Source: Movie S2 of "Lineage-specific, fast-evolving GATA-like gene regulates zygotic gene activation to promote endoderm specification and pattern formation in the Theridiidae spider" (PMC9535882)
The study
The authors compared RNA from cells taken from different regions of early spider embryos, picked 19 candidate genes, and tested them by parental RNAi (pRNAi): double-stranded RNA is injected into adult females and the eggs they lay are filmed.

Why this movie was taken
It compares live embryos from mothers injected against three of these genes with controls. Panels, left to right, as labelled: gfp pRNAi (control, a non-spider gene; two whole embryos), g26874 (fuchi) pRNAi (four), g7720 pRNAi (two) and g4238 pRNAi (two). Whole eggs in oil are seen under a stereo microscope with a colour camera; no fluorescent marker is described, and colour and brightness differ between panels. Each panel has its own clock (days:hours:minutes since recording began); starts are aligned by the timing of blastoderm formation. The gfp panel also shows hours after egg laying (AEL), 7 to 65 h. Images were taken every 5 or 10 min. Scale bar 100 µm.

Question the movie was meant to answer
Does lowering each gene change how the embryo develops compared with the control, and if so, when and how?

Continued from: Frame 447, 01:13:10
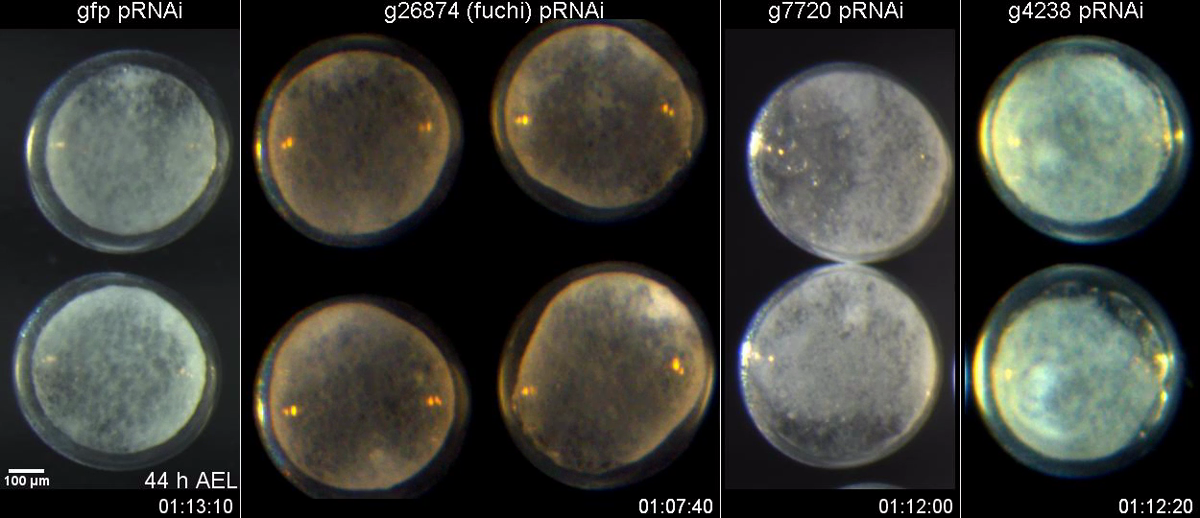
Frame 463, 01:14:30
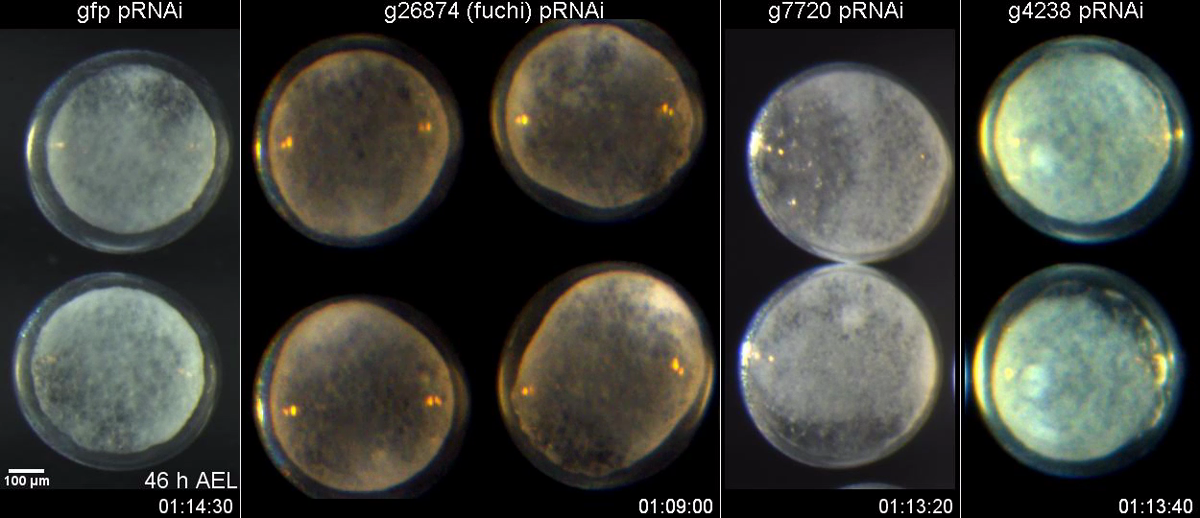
The control embryos are enlarging the opening in the germ disc. Between 44 and 46 h AEL, the loosened area at the upper embryo's edge becomes a darker, speckled field, and a similar field sharpens along one side of the lower embryo while the remaining surface stays densely cellular. Cells on the opening side are probably spreading into thin extraembryonic tissue over yolk as the others consolidate toward a germ band.

The g4238 embryos still show no comparable opening within the disc. The upper cluster gradually becomes brighter and more compact without travelling to a rim; the lower one holds its place as the arcs beside it fade, so these were probably transient surface deformation rather than lasting folds.

In g7720, the lower embryo becomes more patchy near its spot as the sparse zone on the opposite side narrows. Slow turning carries the sparse zone out of view, so only the patchiness suggests loosening.

The fuchi embryos grow more one-sided. In the lower-right embryo, the yolky patch opposite the pale mass darkens and widens, and the upper-right one keeps a smaller beaded yolky edge. The lower-left embryo brightens further along one edge while its small pale patch persists on the other side, so that brightening is not simply the cumulus-like cells. Tissue is probably drawing together at one pole, but no smooth germ band forms.

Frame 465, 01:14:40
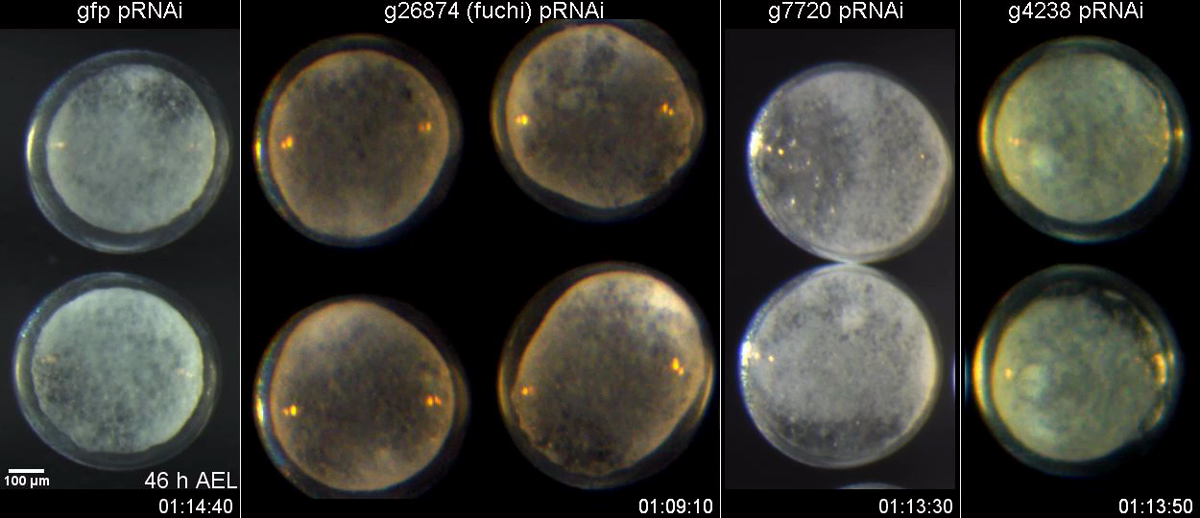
None of the embryos visibly reorganises over these ten minutes, which fits germ-disc opening and cumulus movement unfolding over hours. The control embryos keep their speckled openings at 46 h AEL, with the same boundary against the dense embryonic sheet. Both g4238 embryos keep their pale clusters in place, and the lower one's far surface remains drawn away from the envelope. They look dimmer only because illumination or camera balance shifted across the whole panel, envelope included, so the clusters' lower contrast is not evidence that their cells are dispersing.

The fuchi sheets stay mottled and unevenly shaped, and the lower g7720 embryo keeps its stationary spot and patchy disc. The interval therefore neither strengthens nor weakens the suspected fuchi compaction defect, g4238 migration defect or g7720 delay.

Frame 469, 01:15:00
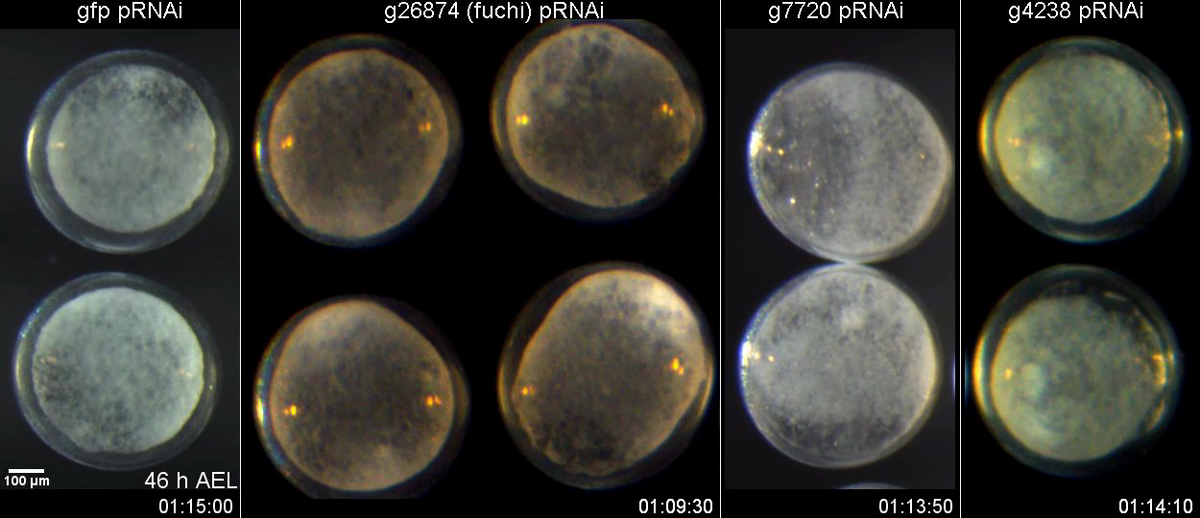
The embryos again hold their organisation over these twenty minutes, as expected for tissue movements that take hours. At 46 h AEL, the control embryos keep the speckled area of probable extraembryonic cells over yolk, and its boundary with the dense embryonic sheet does not measurably advance.

The g4238 clusters stay in place within the disc. Their contrast rises and falls with the brightness of the whole panel, which supports the earlier view that the dimming came from illumination rather than from dispersing cells. The lower cluster looks slightly rounder, but the difference is too small to count as compaction.

The right-hand fuchi embryos keep a pale side and a yolky edge opposite it, and the lower-right one its flattened outline. In g7720, the lower embryo's spot and sparse margin have not moved. So short an interval cannot separate arrest from slow progress in any knockdown.

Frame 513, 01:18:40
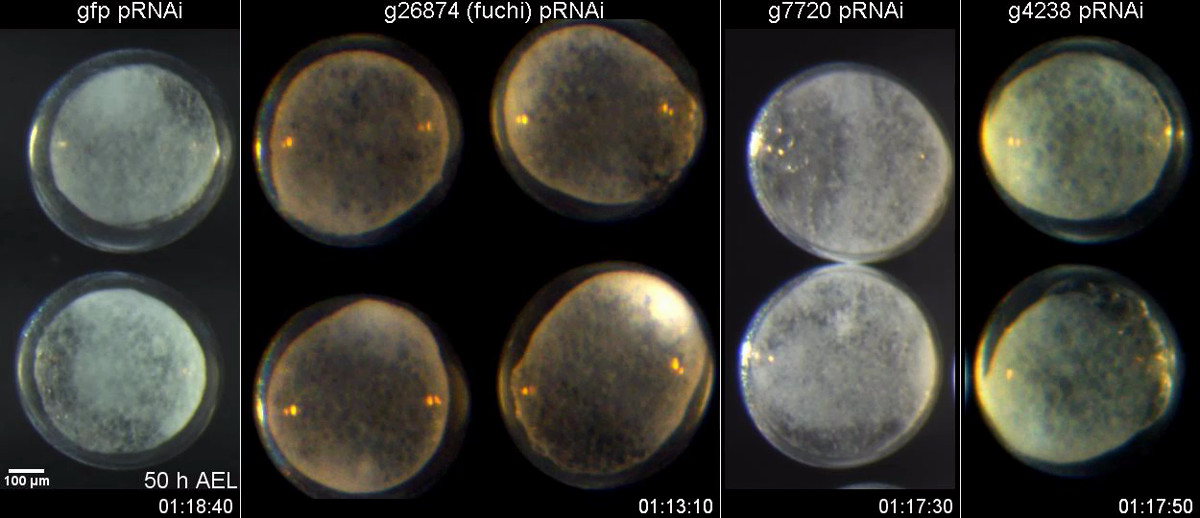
The control embryos are gathering their embryonic cells into a germ band as extraembryonic tissue takes over the yolk-exposing side. By 50 h AEL the lower embryo's dense tissue is smoother and sharply set off from a broad speckled field. In the upper embryo a bright, smooth thickening appears beside the field between 49 and 50 h, probably one end of the condensing germ band, while the speckled field moves toward the edge, partly by turning.

The g4238 embryos change most: both central clusters fade between about 01:15:00 and 01:17:00 on their clock, and the nearby surface becomes coarsely mottled while paler tissue concentrates on one side. The cluster cells probably dispersed and the disc loosened without visible migration to a rim, although turning could also hide them. In *patched* knockdowns the cumulus likewise stays central and the disc opens there (PMC5574703); here the mottling starts beside the faded cluster, so the match is only partial.

The fuchi embryos become strongly one-sided. The lower-right pale mass grows brighter and larger while a dark, coarse yolky field spreads opposite it, and the upper-right embryo shows a smaller version of the same arrangement. The lower-left embryo's pale edge swells into a bulge, and its small patch slips toward the opposite edge without vanishing, as turning would produce. Cells are probably piling up at one pole, with no smooth germ band around the yolk. In g7720, the lower spot shifts with the disc border as the surrounding disc becomes patchier, supporting delayed loosening in a slowly turning embryo.

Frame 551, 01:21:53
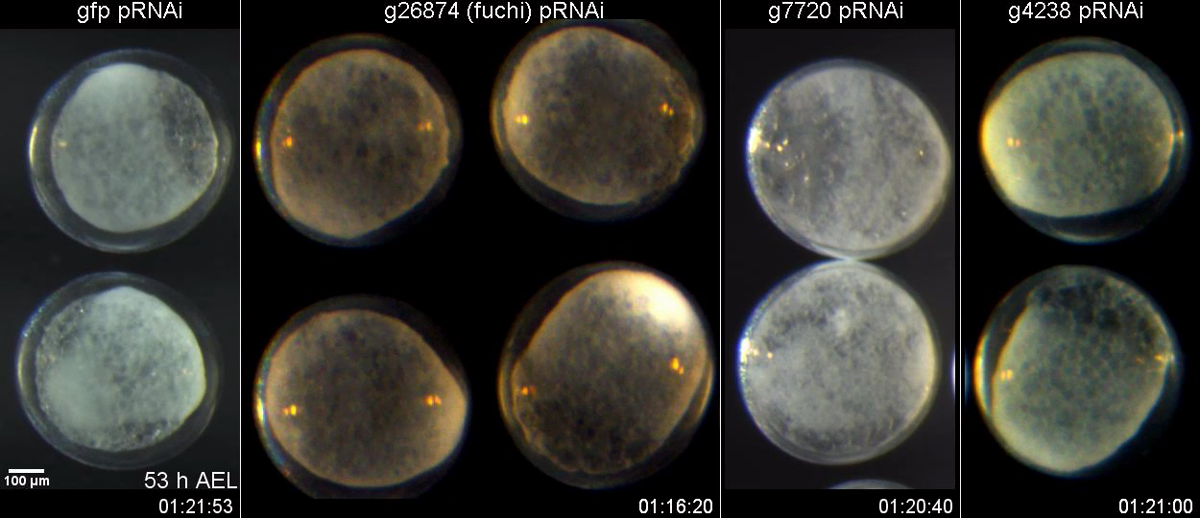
The control embryos keep separating a compact germ band from the thin extraembryonic side. By 53 h AEL the upper one has a smooth pale sheet beside a well-defined speckled field, and in the lower one smooth tissue extends into part of the earlier speckled area, probably as embryonic cells gather or the embryo turns slightly.

The lower-left fuchi embryo turns inside its envelope: its pale bulge swings a quarter turn around the edge, mostly between 01:13:10 and 01:14:50 on its clock, while a faint patch at the opposite edge shifts in the same rotational sense. This is whole-embryo rotation, not cell migration. The bulge resembles the persistent pale mass of its lower-right neighbour, suggesting one-sided cell accumulation without an organised germ band.

In g4238, the lower embryo's yolky region sharpens into a coarse mesh of probably flattened cells, while paler tissue stays opposite, supporting late, abnormal loosening. The g7720 embryos change little.

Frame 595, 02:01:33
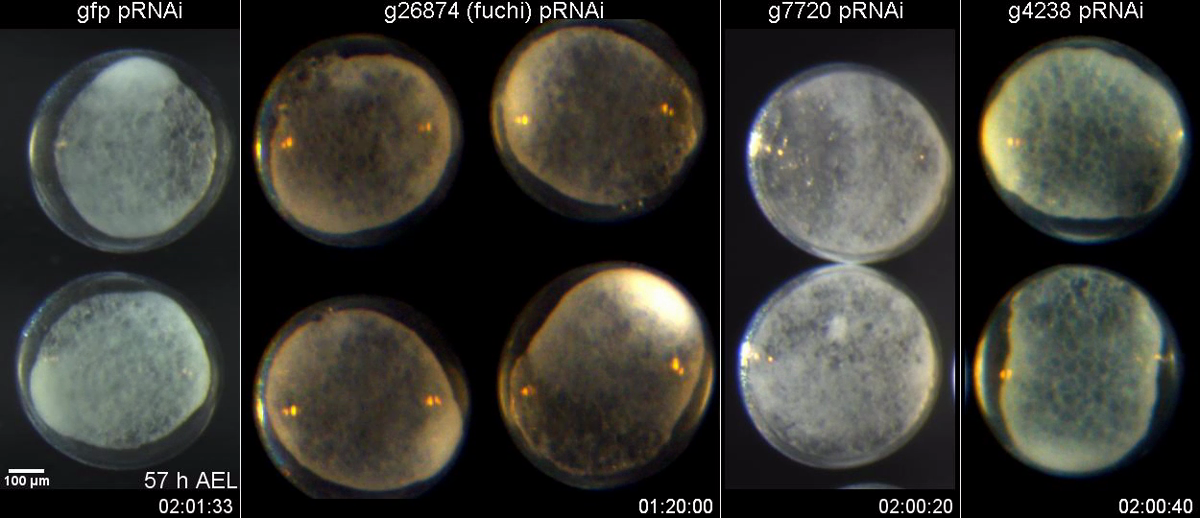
The g4238 sheet is remodelling most. In the upper embryo, a coarse cell mesh replaces much of the smoother surface and dark yolk appears along one edge from about 01:22 on its clock, though rotation may bring some of it into view. The lower embryo becomes straight-sided with shoulders, while the border of its yolky field softens. Cells are probably spreading as denser tissue contracts on both sides. This resembles a more symmetric, belt-like arrangement than the control's one-sided opening, perhaps reflecting failed cumulus migration.

In the control, germ-band tissue keeps condensing: the upper embryo's pale end becomes a bulging cap by 57 h AEL, and the lower develops dense tissue at opposite edges, with some turning likely.

The upper-left fuchi embryo gains a coarse yolky patch at its edge late in the interval, probably through rotation or local loosening, while both lower embryos retain one-sided masses. In g7720, the lower embryo's spot sharpens again without migrating, so its earlier blurring was not permanent dispersal.

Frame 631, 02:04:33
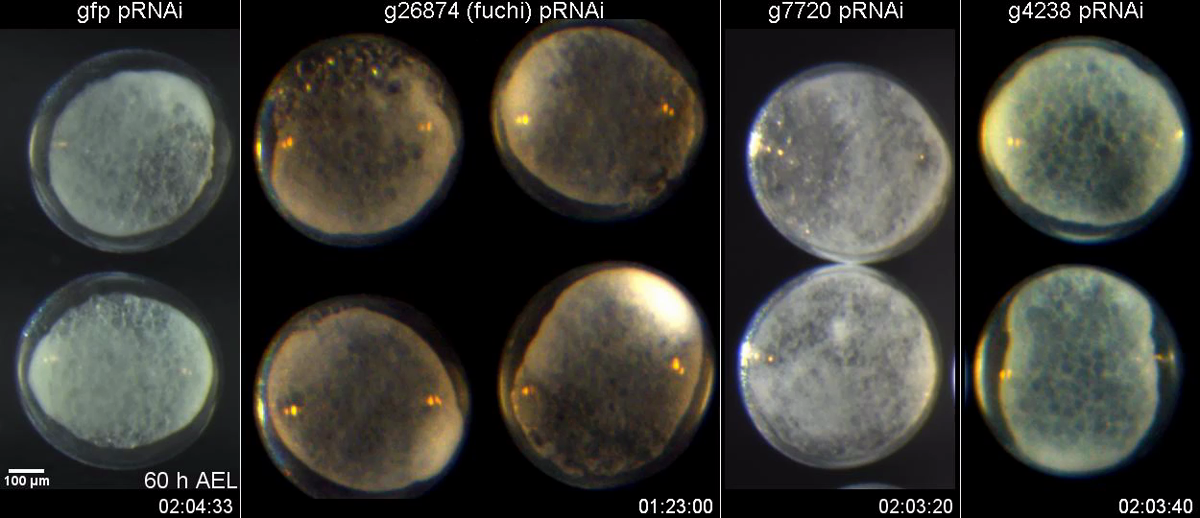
The control's apparent tissue shifts in this interval are mostly whole-embryo turning. In the upper embryo, the pale cap and the speckled extraembryonic field move clockwise together from 57 to 60 h AEL, with the boundary between them kept. The lower embryo turns the same way, bringing its speckled field between two dense flanks. The germ-band and extraembryonic territories therefore look stable and cohesive.

The upper-left fuchi embryo changes most: its edge patch steadily enlarges into a coarse, granular yolky field across one end, beside a still smooth sheet. The embryo may be rolling this region into view, or the sheet may be withdrawing and exposing yolk; the view cannot separate these. Its two right-hand siblings have carried a yolky field opposite their pale mass for many hours, and the lower-left one now shows a beaded edge away from its bulge. Loss of cover over one pole, with tissue heaped at another, is therefore a shared late fuchi phenotype, though it differs in extent between embryos.

In the upper g4238 embryo, the dark mesh becomes more central and paler tissue frames it, strengthening the case for a belt-like arrangement, though turning may contribute. The lower one keeps its shoulders. The lower g7720 disc becomes patchier around its spot, which holds its place, probably slow loosening without migration.

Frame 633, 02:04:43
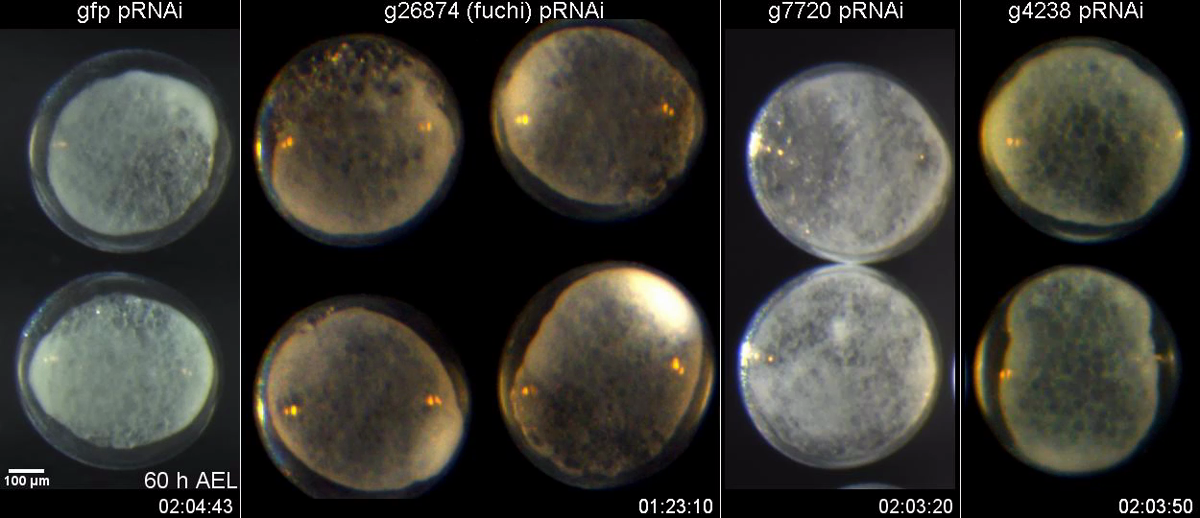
The embryos keep their tissue arrangement over these ten minutes, as expected for movements that unfold over hours. At 60 h AEL, the control embryos hold the division between dense germ-band tissue and speckled extraembryonic tissue. The upper one's pale cap stands out slightly more beside the speckled field, perhaps from continued contraction or a little more turning, but the change is too small to tell.

The g4238 embryos keep the same mesh over yolk, framed by paler tissue, and the lower one keeps its shoulders. Their shift in tint affects the whole panel and so reflects illumination, not thinning or dying cells.

In fuchi, the upper-left embryo's coarse yolky field does not measurably enlarge, so withdrawal and rolling remain indistinguishable, and the lower embryos retain their one-sided masses. The g7720 clock has not advanced, so the unchanged appearance of those embryos says nothing about developmental arrest.

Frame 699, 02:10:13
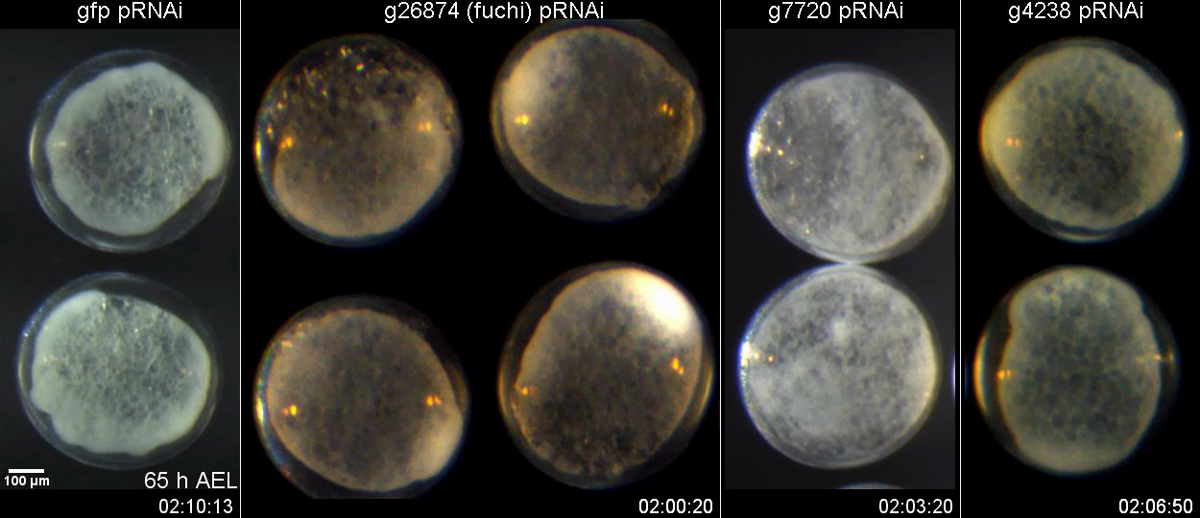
The control embryos now have a thick, cohesive germ band curving around a thin extraembryonic field, with raised ends that are probably the developing head and tail regions. In the upper embryo, the speckled field moves to the centre by about 61 h AEL while the pale cap stays prominent. The lower embryo changes slowly until about 64 h, then its field sweeps from the edge to the centre within about an hour and lobed tissue with a notch appears around it. Whole-embryo turning probably brings this side into view, with continued germ-band condensation adding relief.

The g4238 embryos, which advance only three hours before their panel stops, keep a yolky mesh framed by paler tissue, and one shoulder of the lower embryo softens. The upper control now shows similar framing, so that feature alone is weak evidence for a belt-like arrangement; the missing lobed germ band is the clearer difference.

The fuchi panel advances just 70 minutes and the upper-left yolky field extends slightly. The g7720 panel remains held, so neither can be compared with the control at 65 h.

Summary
A spider egg first covers its yolk with a continuous layer of yolk-rich cells. Those on one side then shrink into a dense germ disc while the rest stay large, flat and yolky (PMC4982120). The cumulus, a group of internalised cells, breaks the disc's radial symmetry by migrating to its rim. In the control, energids reached the surface at about 10–13 h AEL. The disc border appeared at 19–20 h, and the sheet was nearly seamless by 22–27 h. The cumulus left the centre at about 29 h and neared or reached the rim by 34–36 h, and the disc loosened and opened on one side from about 36–41 h. A thick germ band surrounded a thin extraembryonic field by 65 h, with whole-embryo turning accounting for part of the apparent movement. All knockdowns built a blastoderm and formed cumulus-like spots. Fuchi embryos sorted cells into dense and sparse sides, but the sheet stayed coarse and the sparse side was largely lost by 01:03:00. They later heaped tissue at one pole and exposed yolk elsewhere. The g7720 discs condensed late; in the lower embryo the disc then became patchy around a spot that moved only with the whole turning embryo. The g4238 discs closed normally, but their clusters never travelled to the rim, fading at about 01:15:00–01:17:00 on their clock before a coarse mesh spread.

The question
Partly answered. Each knockdown departs from the control after blastoderm formation. Fuchi differs first: condensation is incomplete at 00:12:50 to 00:19:40, the dense–sparse division is reversed between about 00:17:30 and 01:03:00, and no organised germ band appears by the panel's end. The g7720 embryos are slow to condense and show no cumulus migration relative to the disc and no germ band, the least certain phenotype. The g4238 embryos form a disc but fail to move the cumulus to the rim between 01:03:00 and 01:13:10, then loosen abnormally (01:18:40 onward). Few embryos, differing views, approximate alignment and panels that stop before the control's 65 h limit this. The movie cannot show knockdown efficiency, cell identity or signalling.

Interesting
1. Fuchi embryos start a germ disc and then lose it: the sparse side of both left-hand embryos dwindles until no ring remains (00:19:40 to 01:03:00). Tracked cells in another fuchi embryo of this study likewise shift toward the disc and then return, so fuchi may be needed to hold the disc rather than to start it. Confidence is moderate to high, although turning contributes. Membrane imaging of disc and extraembryonic cell areas would test it.

2. Fuchi cumulus-like spots form without a compact disc and later stretch into streaks (01:09:50), before bright tissue builds at one pole and yolk is exposed opposite it, most clearly at lower right (01:13:10 to 02:10:13). The clusters may migrate late and scattered, and a weakly cohesive sheet may contract toward one pole. In the lower-left embryo the bulge lies far from the persisting spot, so the mass is not simply cumulus cells. The polarity is clear but its cause is uncertain. Cumulus and endoderm markers, nuclear tracking and cell-death staining would help.

3. The g4238 clusters fade in place before a yolky mesh appears, framed by paler tissue (01:18:40, 02:10:13). *patched* knockdown similarly leaves the cumulus central, opens the disc there and gives a radially symmetric embryo, whereas *Ets4* knockdown disperses the cumulus and the disc does not open (PMC5574703). The g4238 phenotype could combine failed migration with late loosening. Confidence is low to moderate, because rotation could hide movement and the control later shows similar framing. Phospho-Mad staining and multi-angle imaging with labelled cumulus cells would test it.

